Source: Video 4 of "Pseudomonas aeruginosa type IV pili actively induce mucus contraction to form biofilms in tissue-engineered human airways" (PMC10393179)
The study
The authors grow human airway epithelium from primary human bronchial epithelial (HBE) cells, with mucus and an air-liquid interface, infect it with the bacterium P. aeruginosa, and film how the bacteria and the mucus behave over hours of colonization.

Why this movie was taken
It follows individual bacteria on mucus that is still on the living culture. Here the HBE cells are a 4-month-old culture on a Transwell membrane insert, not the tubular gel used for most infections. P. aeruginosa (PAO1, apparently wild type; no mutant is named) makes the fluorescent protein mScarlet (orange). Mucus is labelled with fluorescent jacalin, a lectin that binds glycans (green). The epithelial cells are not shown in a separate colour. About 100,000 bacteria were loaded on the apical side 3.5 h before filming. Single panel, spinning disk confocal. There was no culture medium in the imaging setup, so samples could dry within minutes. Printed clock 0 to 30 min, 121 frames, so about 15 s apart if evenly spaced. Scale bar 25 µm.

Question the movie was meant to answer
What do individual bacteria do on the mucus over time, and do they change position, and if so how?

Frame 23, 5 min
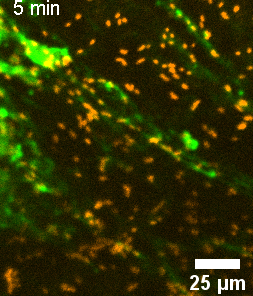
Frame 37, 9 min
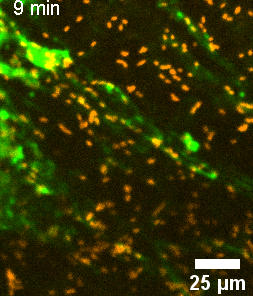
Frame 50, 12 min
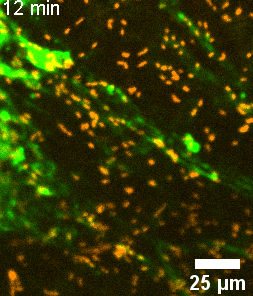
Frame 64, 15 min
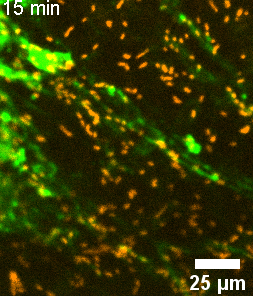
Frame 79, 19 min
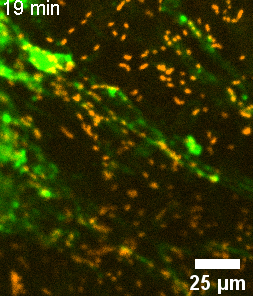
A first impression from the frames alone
A jacalin-poor pocket opens inside the dense mucus clump beside attached bacteria and persists. The clump looks evenly jacalin-bright here through about 3-4 min. From about 5 min a darker, grainy patch a few microns wide appears, and it remains to the end, when bacteria partly surround it. It stays visible at 12-15 and 20-25 min, when focus has recovered, so the shared focus loss at 5-8 min does not easily explain it. The notes call the mucus stable and do not mention it. Possible causes are local mucin or glycan degradation by attached bacteria, bacteria or pili pulling mucus aside, an unlabelled cell or bubble rising into the plane, or local bleaching. The clump is near display saturation, so the real signal loss could differ from what is shown.

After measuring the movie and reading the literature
Mucus "pocket" is mostly an old gap and defocus
The dark spot that seems to open in a mucus clump beside bacteria is already there in the first frame, and most of its growth follows the microscope's focus, although a small slow widening remains unexplained.

The tests that would settle this, unclipped z-stacks and uninfected or mutant controls in the same preparation, cannot be run from the available files. The evidence is one pocket in one clump of one movie.

Mucus on a living airway culture is not a uniform slab, so a gap in it means little unless it can be shown to form. The first reader saw a dark pocket appear at about 5 minutes inside the brightest clump, next to attached bacteria, and suggested degradation or pulling.

The dark patch is real, but it does not first open at 5 minutes. In the green channel a narrow cleft is present in frame 1 and in all of the first five raw frames, at 18-23 pixels. The colour overlay hides it among saturated green and yellow.

Most of what changes at 5 minutes follows focus. The pocket goes from 21 pixels to 50 in the first defocus, back to 21-22 when focus recovers, to 64 in the second defocus, and to 99 in the last. Its area mirrors image sharpness outside the clump (r = -0.91), and the left part of the clump, away from the pocket, shrinks in step (r = -0.92). A purely destructive cause should not mostly reverse when focus returns.

Some results go against a pure focus effect. Recovery is incomplete: at matched high sharpness, the area below 230 rises from 36.8 pixels in early frames (n=6) to 47.5 in frames 41-65 (n=11), and the area below 170 from 4.8 to 11.3. My first match hid this because its early frames were 17-20, already going out of focus. A time term stays in every such regression, and the slit becomes rounder. After 22 minutes the pocket is about 42 pixels at moderate sharpness. So a small, slow widening or darkening is seen; its cause is untested. The clump as a whole had not fully recovered either (left part 596 versus 637 pixels), and the Methods warn of drying within minutes. I therefore favour height change or drying, as inference, and leave a small chance that bacteria pulled or eroded the rim.

Three other movies, viewed as stills in different setups, show no pocket opening, but have gaps from the start in isolated mucus and a colonized clump; the bacteria-free mucus looked unchanged.

The paper cites this movie only for twitching, and none of Figs 1-7 shows this clump. It attributes small mucus-area changes in an uninfected control to bleaching and focus drift. Searches found no matching report. The proposed opening is mainly a focus and display artefact on a pre-existing cleft.

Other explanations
1. Type IV pili pulling mucus aside, contributing to the slow widening (about 8%). For: the source paper shows pilus-driven contraction in AirGels; nearby bacteria rearrange; a small widening survives focus matching. Against: it cannot explain the reversible part; no mutant or uninfected control in this setup. Untested. 
2. Mucinase or glycan loss (about 3%). For: bacteria adjoin; slow residual. Against: dimming of the rest of the clump accompanies it; most of the 5-min change reverses. The paper's Δxcp result concerns biofilm formation and does not test this. Untested. 
3. Axial motion, tilt or drying (part of the best explanation). For: the Methods say preparations dehydrate within minutes; the clump drifts about 8 px down and 5 right; another green body brightens while the clump shrinks. Against: no z-stack. 
4. Local bleaching (about 2%). Against: most of the change at 5 min reverses; whole-field illumination. It could add slightly to the slow residual. 
5. Unlabelled cell or bubble rising at 5 min (about 3%). Against: the cleft precedes 5 min. A static unlabelled object filling the gap is not excluded. 
The remaining few percent is left to causes not listed.

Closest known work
PMC10393179 (opened in passages) is the nearest. Same: P. aeruginosa on jacalin-labelled mucus; pilus-driven mucus deformation; and, in S8 Fig legend, apparent mucus area changing by bleaching and focus. Differs: contraction of mucus patches over tens of minutes to hours in AirGels, not a pocket inside a clump. What is left as new: nothing established; only an unexplained small widening of one cleft. 
PMC8620232 (opened by keyword, only a reference-list passage returned): airway mucus threads, no such pocket seen. PMC5596833 and PMC10661087 (abstract openings only): structured mucus bundles and strands without infection. 
Four searches of titles and abstracts found no report of a bacterium-made pocket within minutes.

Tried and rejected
My first claim of full return to baseline was rejected: the early matched frames were only 17-20, and a stricter match shows incomplete return. Whole-clump phase correlation was off by 2-3 px, so I registered on the upper edge and tip. A first window included clump exterior and was narrowed. Subtracting 0.54×red fails where a channel clips. Left-field green as a focus proxy correlated weakly (-0.29). A whole-clump brightness covariate partly contained the pocket and shrank the time term to 1.9 px per SD; a left-clump covariate that excludes the pocket leaves about 6 px per SD, so the first was dropped. The right-hand green body grows with time and is not a clean control; with it the time term is large (26.8). Uniform 15% dimming of the early pocket gives 41 px, close to the late residual, but does not prove dimming is the cause.

